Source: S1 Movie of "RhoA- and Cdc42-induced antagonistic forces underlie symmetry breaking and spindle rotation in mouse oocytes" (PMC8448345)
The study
The authors film living mouse oocytes through meiosis II, tracking chromosomes, the cell cortex and cytoplasmic movement, and test which cortical and cytoskeletal mechanisms position the spindle. Before activation, oocytes are arrested in metaphase II, with the spindle lying close and parallel to the cortex.

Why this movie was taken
It is part of the basic description of the division in an oocyte without inhibitor treatment. The oocyte (OF1 mouse) was injected with cRNA for H2B-mCherry, which labels chromosomes (yellow), and released from arrest without sperm by a brief ethanol treatment (7%, 7 min). Grey is brightfield; spindle microtubules are not labelled. Single panel, one confocal Z-plane, 63x objective, 37 °C, so material can leave the focal plane. One image per minute; the printed clock runs from 0 to 70 min. What event the clock's zero marks is not stated in the caption. Scale bar 10 µm. The black corners are outside the image.

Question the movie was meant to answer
After activation, how do the chromosomes, the cell outline and the cytoplasm change over time, and where in the oocyte?

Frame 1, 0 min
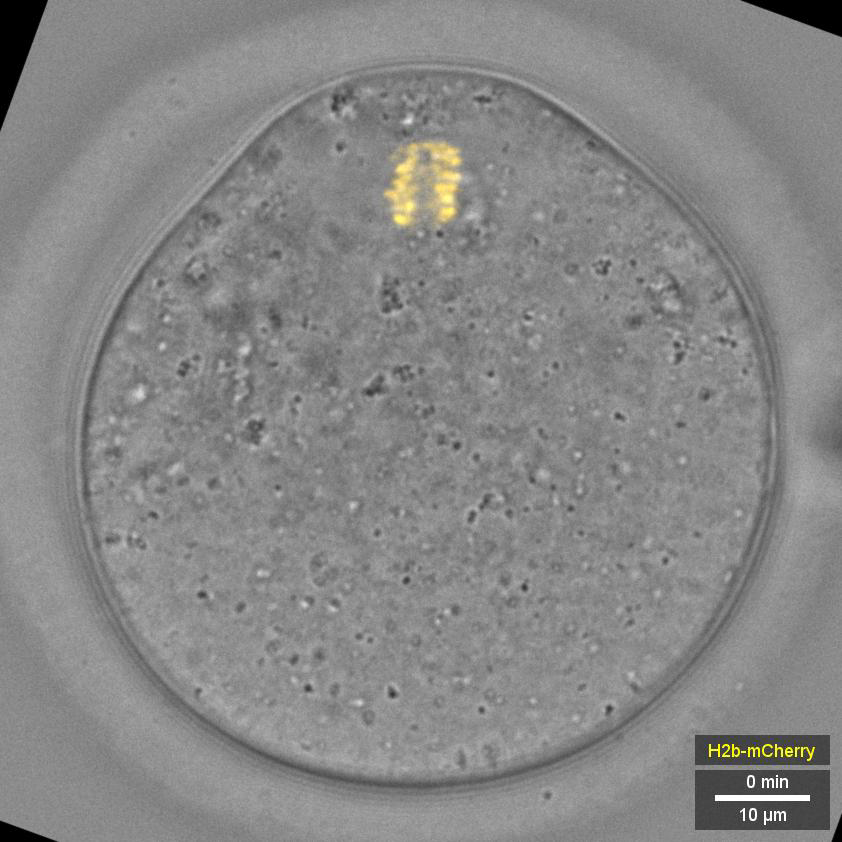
A mouse egg in meiosis II must discard one set of sister chromatids into a tiny polar body while keeping nearly all its cytoplasm. It waits in metaphase II with Emi2 restraining the APC/C. Ethanol substitutes for sperm by raising calcium, which frees the APC/C to destroy securin and cyclin B, so separase can cut the cohesin holding sisters together. From other work, Ran-GTP around chromatin induces an Arp2/3-built actin cap in the overlying cortex, bordered by myosin II. Actin-driven cytoplasmic flow can also push on the spindle. A spindle lying parallel to the surface must be turned so that only one chromatid set faces the cortex; the film probes how chromosomes, cortex and cytoplasm move as this is resolved.

Here the oocyte has already left arrest and is in early anaphase II. H2B-mCherry shows two facing chromatid sets about 5 µm apart, with some signal still bridging them at their cortex-facing ends. Both sets lie at similar depth, so the unlabelled spindle must still run roughly parallel to the nearest cortex, and neither set is yet committed to the polar body. The cortex over the chromosomes forms a broad dome with straightened flanks, suggesting local differences in tension, while the rest of the roughly 73 µm cell is round. Cytoplasmic flow cannot be judged from one frame.

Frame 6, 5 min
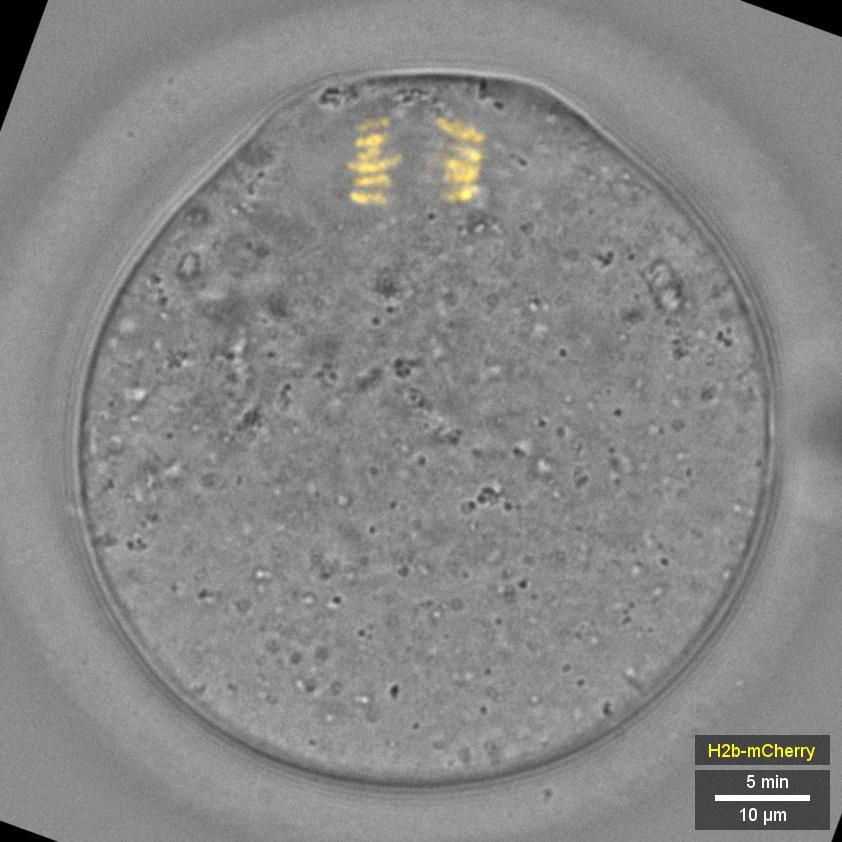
The oocyte completes chromatid disjunction and pulls the two sets apart along a spindle that remains parallel to the cortex. The H2B-mCherry bridge breaks within the first 1–2 min, and separation grows from about 5 to nearly 10 µm, roughly 1 µm/min. Chromatids lie lengthwise along the spindle axis, some with arms trailing inward, as expected when kinetochores lead. Without labelled microtubules, kinetochore-fibre shortening and spindle elongation cannot be separated.

Both sets also move about 2–3 µm toward the cortex together, so there is translation but little rotation, and neither is yet favoured for the polar body. Granules deeper in the cell creep the same way by about 1 µm while the opposite cortex stays put. This could be actin-driven streaming pushing on the spindle, although cortical pulling could also contribute. The overlying dome flattens between two sharper shoulders, probably reflecting cap and myosin reorganisation. No furrow is visible.

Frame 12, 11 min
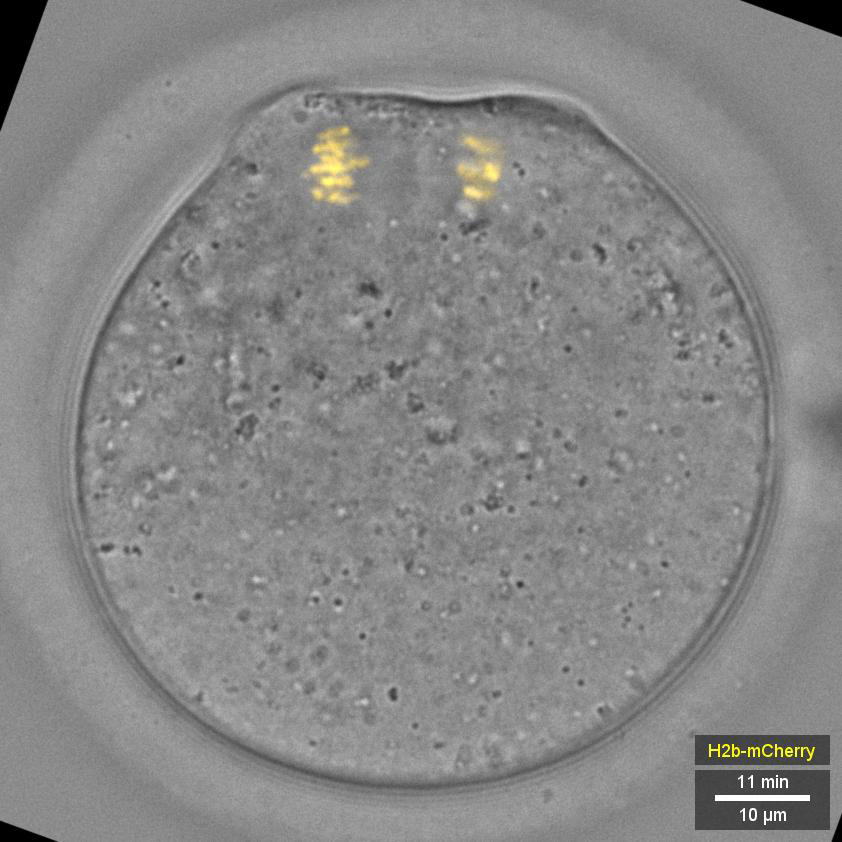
Anaphase continues and the cortex now begins to change shape. The spindle moves the chromatid sets from about 10 to 15 µm apart, still near 1 µm/min, which suggests spindle elongation is contributing. The sets remain at nearly equal depth, so there is still no clear rotation in this plane. The set near the left shoulder has travelled about twice as far as its partner, whose H2B-mCherry signal shrinks late, probably by leaving focus; this could hide some out-of-plane tilt.

The overlying cortex first stays flat, then sinks inward by 2–3 µm, with a shallow dip from about 9–11 min. The dip lies between the sets, closer to the dimmer one, leaving shoulders on either side. This may be early furrowing by RhoA-driven actomyosin signalled from the central spindle, although cap-related tension is also possible. Deeper granules no longer creep cortexward and some shift slightly inward, so sustained streaming toward the spindle is not supported here.

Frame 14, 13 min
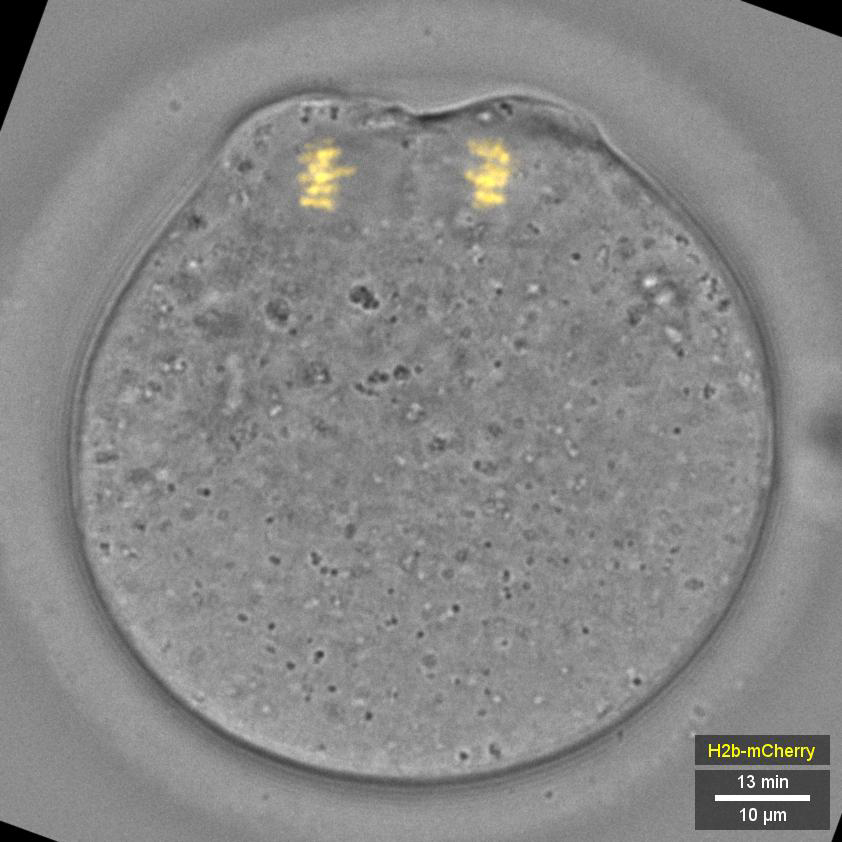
The oocyte now begins a one-sided cytokinetic furrow above the spindle, before either chromatid set has been chosen for the polar body. The shallow dip sharpens into a notch about 2.5 µm deep and now lies nearer the midpoint between the sets, beneath which a faint band marks the probable central spindle. This strengthens the furrow reading: in other mouse eggs the anaphase midzone induces a unilateral furrow in the nearby cortex (PMC3179692), and here RhoA-driven actomyosin probably contracts in the same way. The cortex bulges into two domes, one over each set, consistent with chromatin-derived Ran-GTP acting on both sides, although displacement by the furrow could contribute.

The chromatid sets separate from about 15.5 to 18 µm, so spindle elongation probably continues. The left set moves inward by about 1 µm and its partner by about 0.3 µm, which levels the axis rather than starting a clear rotation. The partner regains its H2B-mCherry signal, so its earlier dimming was probably focal drift, which weakens the suggestion of tilt.

Cytoplasm between and beneath the sets now starts to move away from the cortex, by roughly 0.5–1.4 µm in 2 min. A focus shift makes the exact speed uncertain, but the direction is opposite to the creep in the first minutes, and it begins as the notch sharpens. The ingressing cortex could be driving it.

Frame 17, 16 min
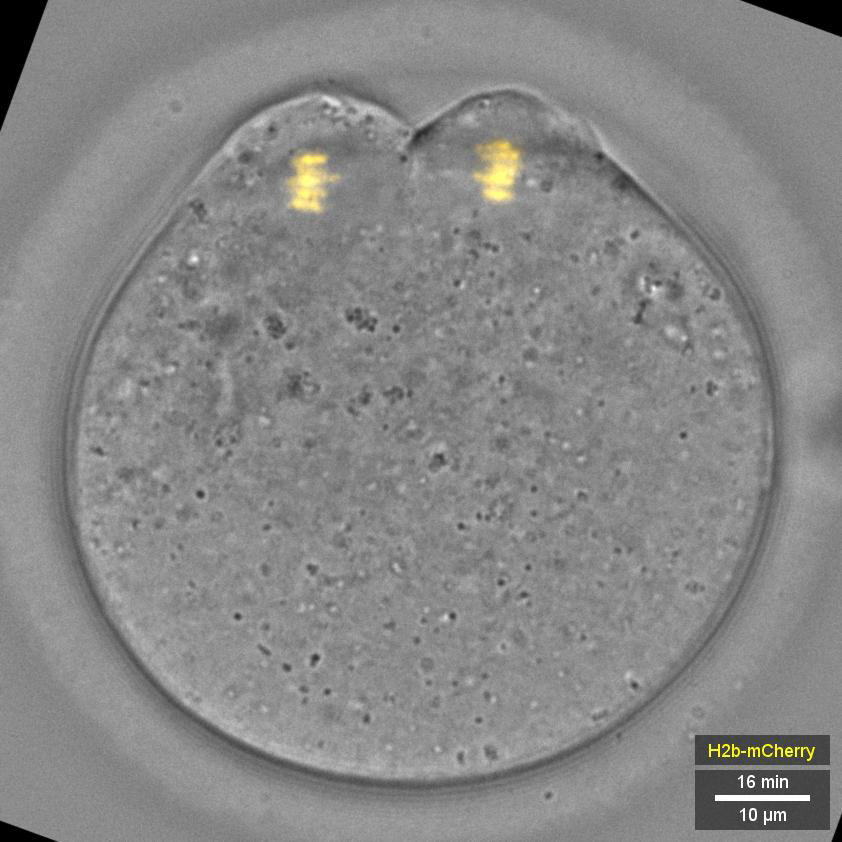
The oocyte deepens its one-sided furrow and shows the first slight sign of breaking the symmetry between its chromatid sets. The notch sinks steadily by about 2.5 µm to about 5 µm deep, almost midway between the sets, fitting midzone-signalled actomyosin contraction. The faint midzone band persists beneath it.

The spindle separates the sets from about 18 to 20 µm while they become more compact. The left set drops inward and its partner rises, each by only about 0.5 µm, so their axis tilts roughly 3°. The trend is gradual but small. If it persists, the right set would be the polar-body candidate. Its dome rises slightly and sharpens, perhaps through stronger cap-driven protrusion, but furrow displacement could contribute.

Cytoplasm beneath the spindle now streams inward by about 1.5–2.5 µm in 3 min and fans out toward the flanks, while granules near the opposite cortex barely move. This organises the inward movement that began with the notch into a coherent flow. The ingressing furrow probably displaces this cytoplasm, although myosin-driven cortical flow is possible. Either way, this central stream is not pushing the spindle cortexward.

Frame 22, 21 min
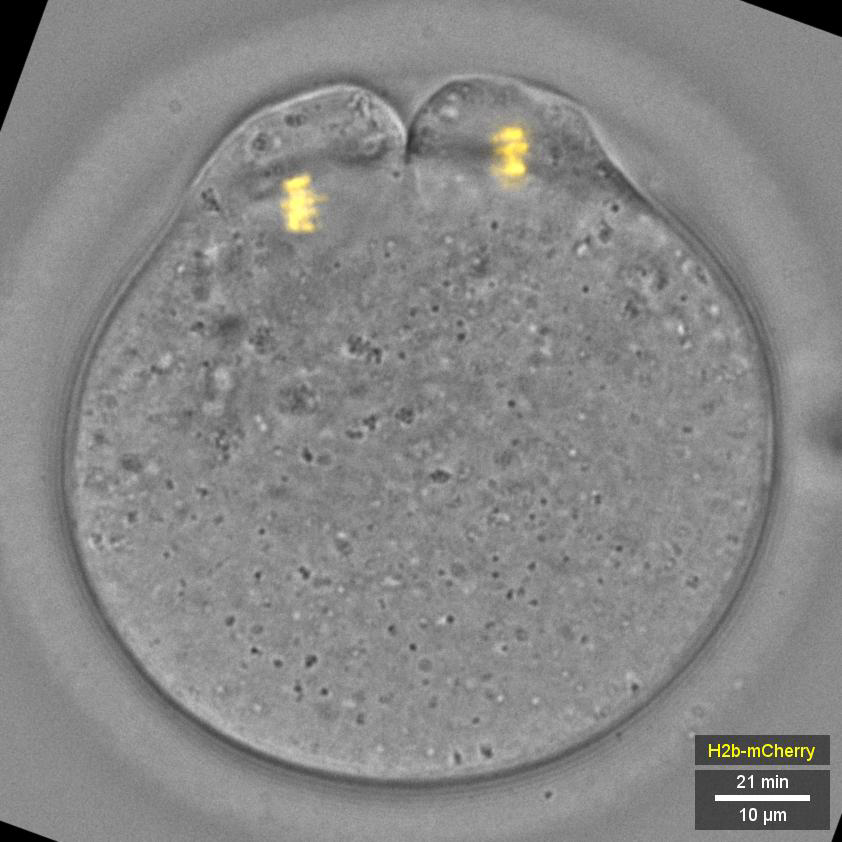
The oocyte now clearly breaks symmetry: the spindle turns while its furrow keeps ingressing. The right chromatid set rises about 2 µm with its dome, while the left sinks about 2.5 µm, steadily tilting their axis from roughly 3° to 14°. This is the fastest turning so far, about 2° per minute. It confirms the earlier hint of rotation and strengthens the right set's candidacy for the polar body, although cytokinesis has not yet separated it. The sets move from about 20 to 23 µm apart, so anaphase elongation probably continues, now more slowly.

The notch becomes a narrow cleft about 8 µm deep, partly because both domes bulge outward. The left dome fills with granules as its chromatids retreat, so bulging alone does not capture a set. Weaker Ran-GTP signalling there could follow, but is not visible here.

Cytoplasm beneath the spindle flows inward by about 2–3 µm, while granules along the flank of the sinking set drift slightly toward the cortex and those near the opposite cortex barely move. The egg thus circulates its cytoplasm around the sinking set, and the return limb probably helps fill the left dome. The inward limb could help draw the left set down; furrow displacement or cortical actomyosin flow could drive it, or the turning spindle could drag it.

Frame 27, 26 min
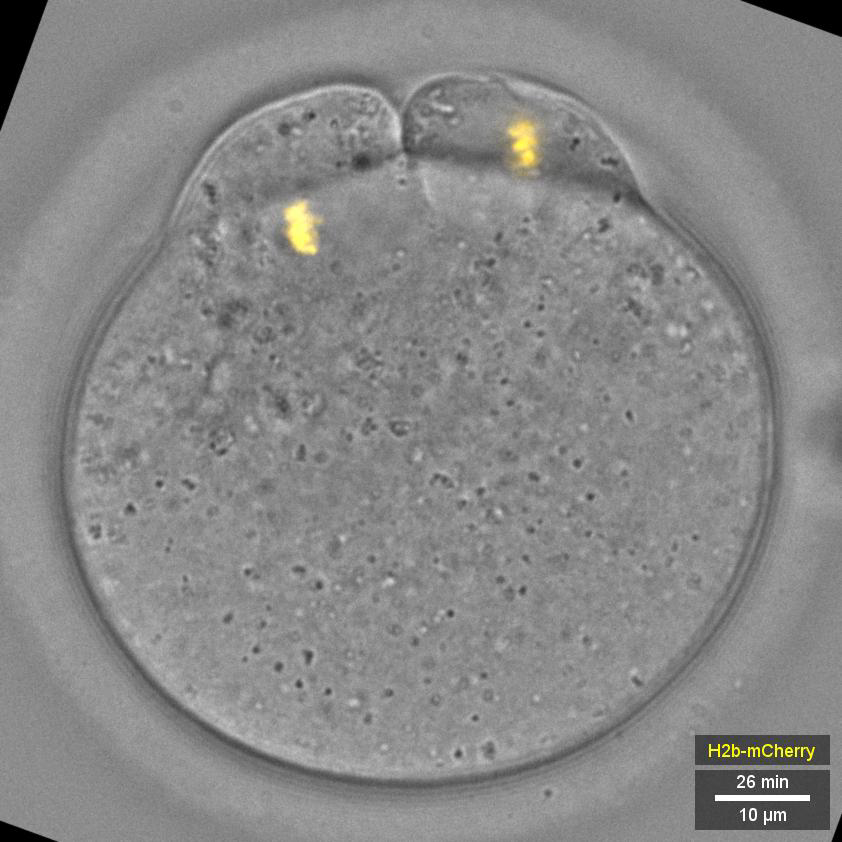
The oocyte keeps turning its spindle, slightly more slowly than before, carrying the right chromatid set into its dome and drawing the left set out of the other. The left H2B-mCherry mass sinks about 2.5 µm and the right rises and shifts outward by about 1 µm, tilting their axis from about 14° to 21°. Separation grows from 23 to 25 µm, so the spindle probably still elongates slowly.

The cleft stays near 8 µm deep, so rotation can proceed without further visible ingression here. The right dome gains a sharper outer shoulder, and a dark band defines its base; this may be the furrow wrapping around it above or below focus. The chromatids lie mostly beyond this band but still overlap it, so capture is incomplete. The left dome broadens without its chromatids.

The circulation persists but weakens. Central granules beneath the spindle still move inward, by about 1–1.5 µm, while those along the flank of the sinking set move about 1 µm toward the cortex and into the left dome; distal ones barely move. Cytoplasm on the outer side of the left set thus moves opposite to the chromatids, so only the inward limb on its spindle side could help lower it, and spindle drag remains possible.

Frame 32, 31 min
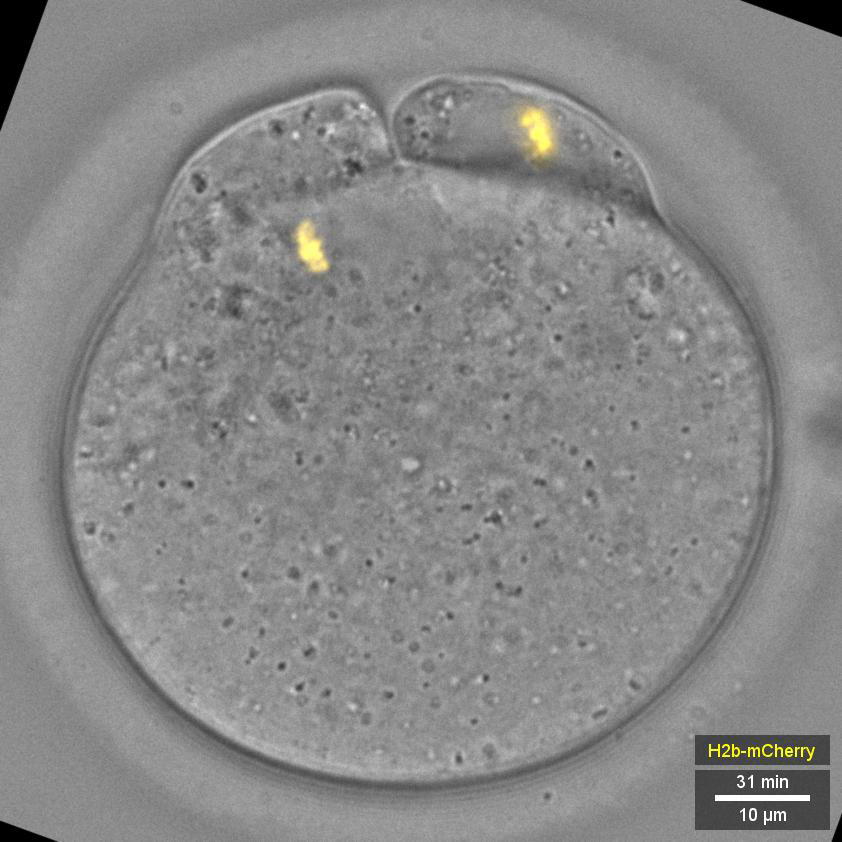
The oocyte keeps turning its spindle, and the right chromatid set is now almost entirely inside the prospective polar body. That H2B-mCherry mass rises about 1.2 µm and moves outward about 1.4 µm, clearing most of the dark band at the dome's base. The left set sinks another 2 µm and shifts toward the cell centre. Their axis tilts from about 21° to 27° and the chromatid plates tilt the same way, so the spindle is probably turning as a linked unit. Separation reaches about 27 µm, as elongation slows.

The cleft deepens little, while the right dome's base narrows to a sharper outer shoulder, which supports the furrow wrapping around it. The faint midzone line shifts slightly toward the right dome, away from beneath the cleft; the contractile signal may be moving with the turning spindle. The left dome, without chromatids, persists.

Distal granules stay put, but the circulation goes on weakly: cytoplasm on the spindle side of the left set moves about 1–1.5 µm inward and toward the polar-body side, while granules on its outer flank move about 1.4 µm toward the cortex. The left set moves with the inner stream, so residual flow could help sustain rotation, alongside persistent furrow forces.

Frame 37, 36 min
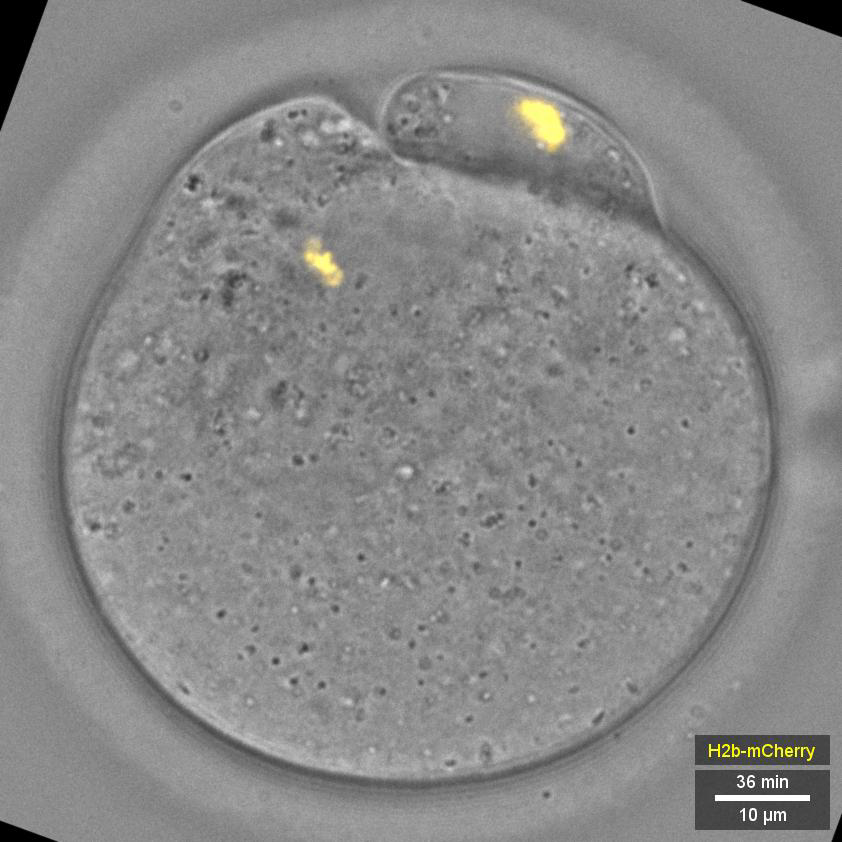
The oocyte now encloses the right chromatid set in the prospective polar body and starts to abandon the rival protrusion. That H2B-mCherry mass rises about 1 µm and clears the dark band at the dome's base, while the left set sinks about 1.6 µm and moves another 1.3 µm toward the cell centre. Their axis tilts steadily from about 27° to 33°. The polar-body plate turns much further, by roughly 20°, so it begins to align with its own cortex and no longer simply follows the spindle. Separation barely grows, to about 27.5 µm, so anaphase elongation is nearly finished while rotation continues.

The left dome slackens: its crest begins to retreat, its steep inner flank becomes a slope and the cleft opens, while the polar-body dome overhangs it. Loss of nearby chromatin probably weakens Ran-GTP and cap-actin support, although tension redistributed by the furrow could also flatten it.

Granules on the outer flank of the inner set still drift about 1 µm toward the cortex, while those beneath the spindle move inward by about 0.5–0.7 µm. This is a weak remnant of the circulation rather than random motion, and slower than the inner set itself, so flow is unlikely to be the sole driver. Final abscission is not visible.

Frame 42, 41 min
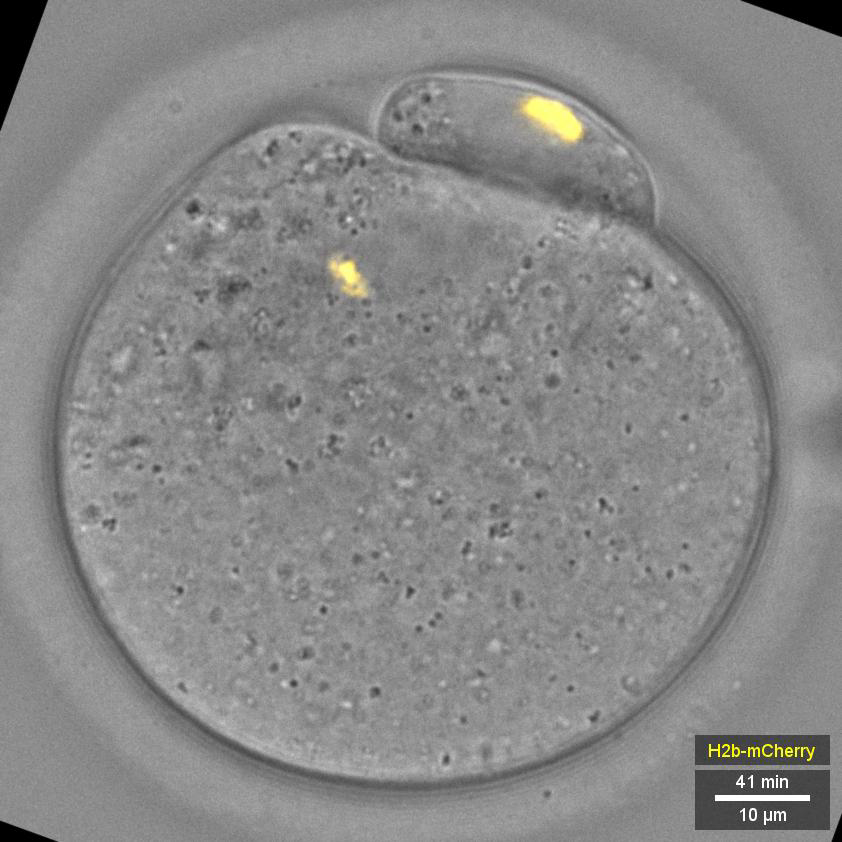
The oocyte now resorbs the rival protrusion while its spindle continues to turn. The left dome's crest sinks about 3 µm, mostly after 38 min, and its granules retreat with it. Its concave outer flank fills out, so the cortex is rounding up and returning cytoplasm to the egg. This extends the slackening already seen and fits loss of chromatin-supported actin after the left set moved deeper, though cap actin is not visible.

The collapse reorganises the flow. Cytoplasm leaving the dome streams past the inner chromatid set and on beneath the polar body: granules on the dome side of the set move about 2 µm sideways and 2 µm deeper, those ahead of it about 1.5–2 µm. The inner set moves the same way, about 3 µm toward the cell centre and deeper, and faster than before. The returning cytoplasm may therefore help push it, although the set outruns its surroundings and spindle-borne force is probably still needed.

Chromatid separation stays near 27.5 µm, so anaphase elongation has effectively stopped. Rotation continues from about 33° to 38°. The polar-body plate turns more than the spindle axis and now lies almost along its outer cortex, suggesting that its attachment to the spindle is loosening or that the cortex is orienting it.

The polar-body boundary looks sharper without its base narrowing in this plane. A granule-poor zone, probably the remaining spindle, still extends from it toward the inner set; abscission cannot be judged.

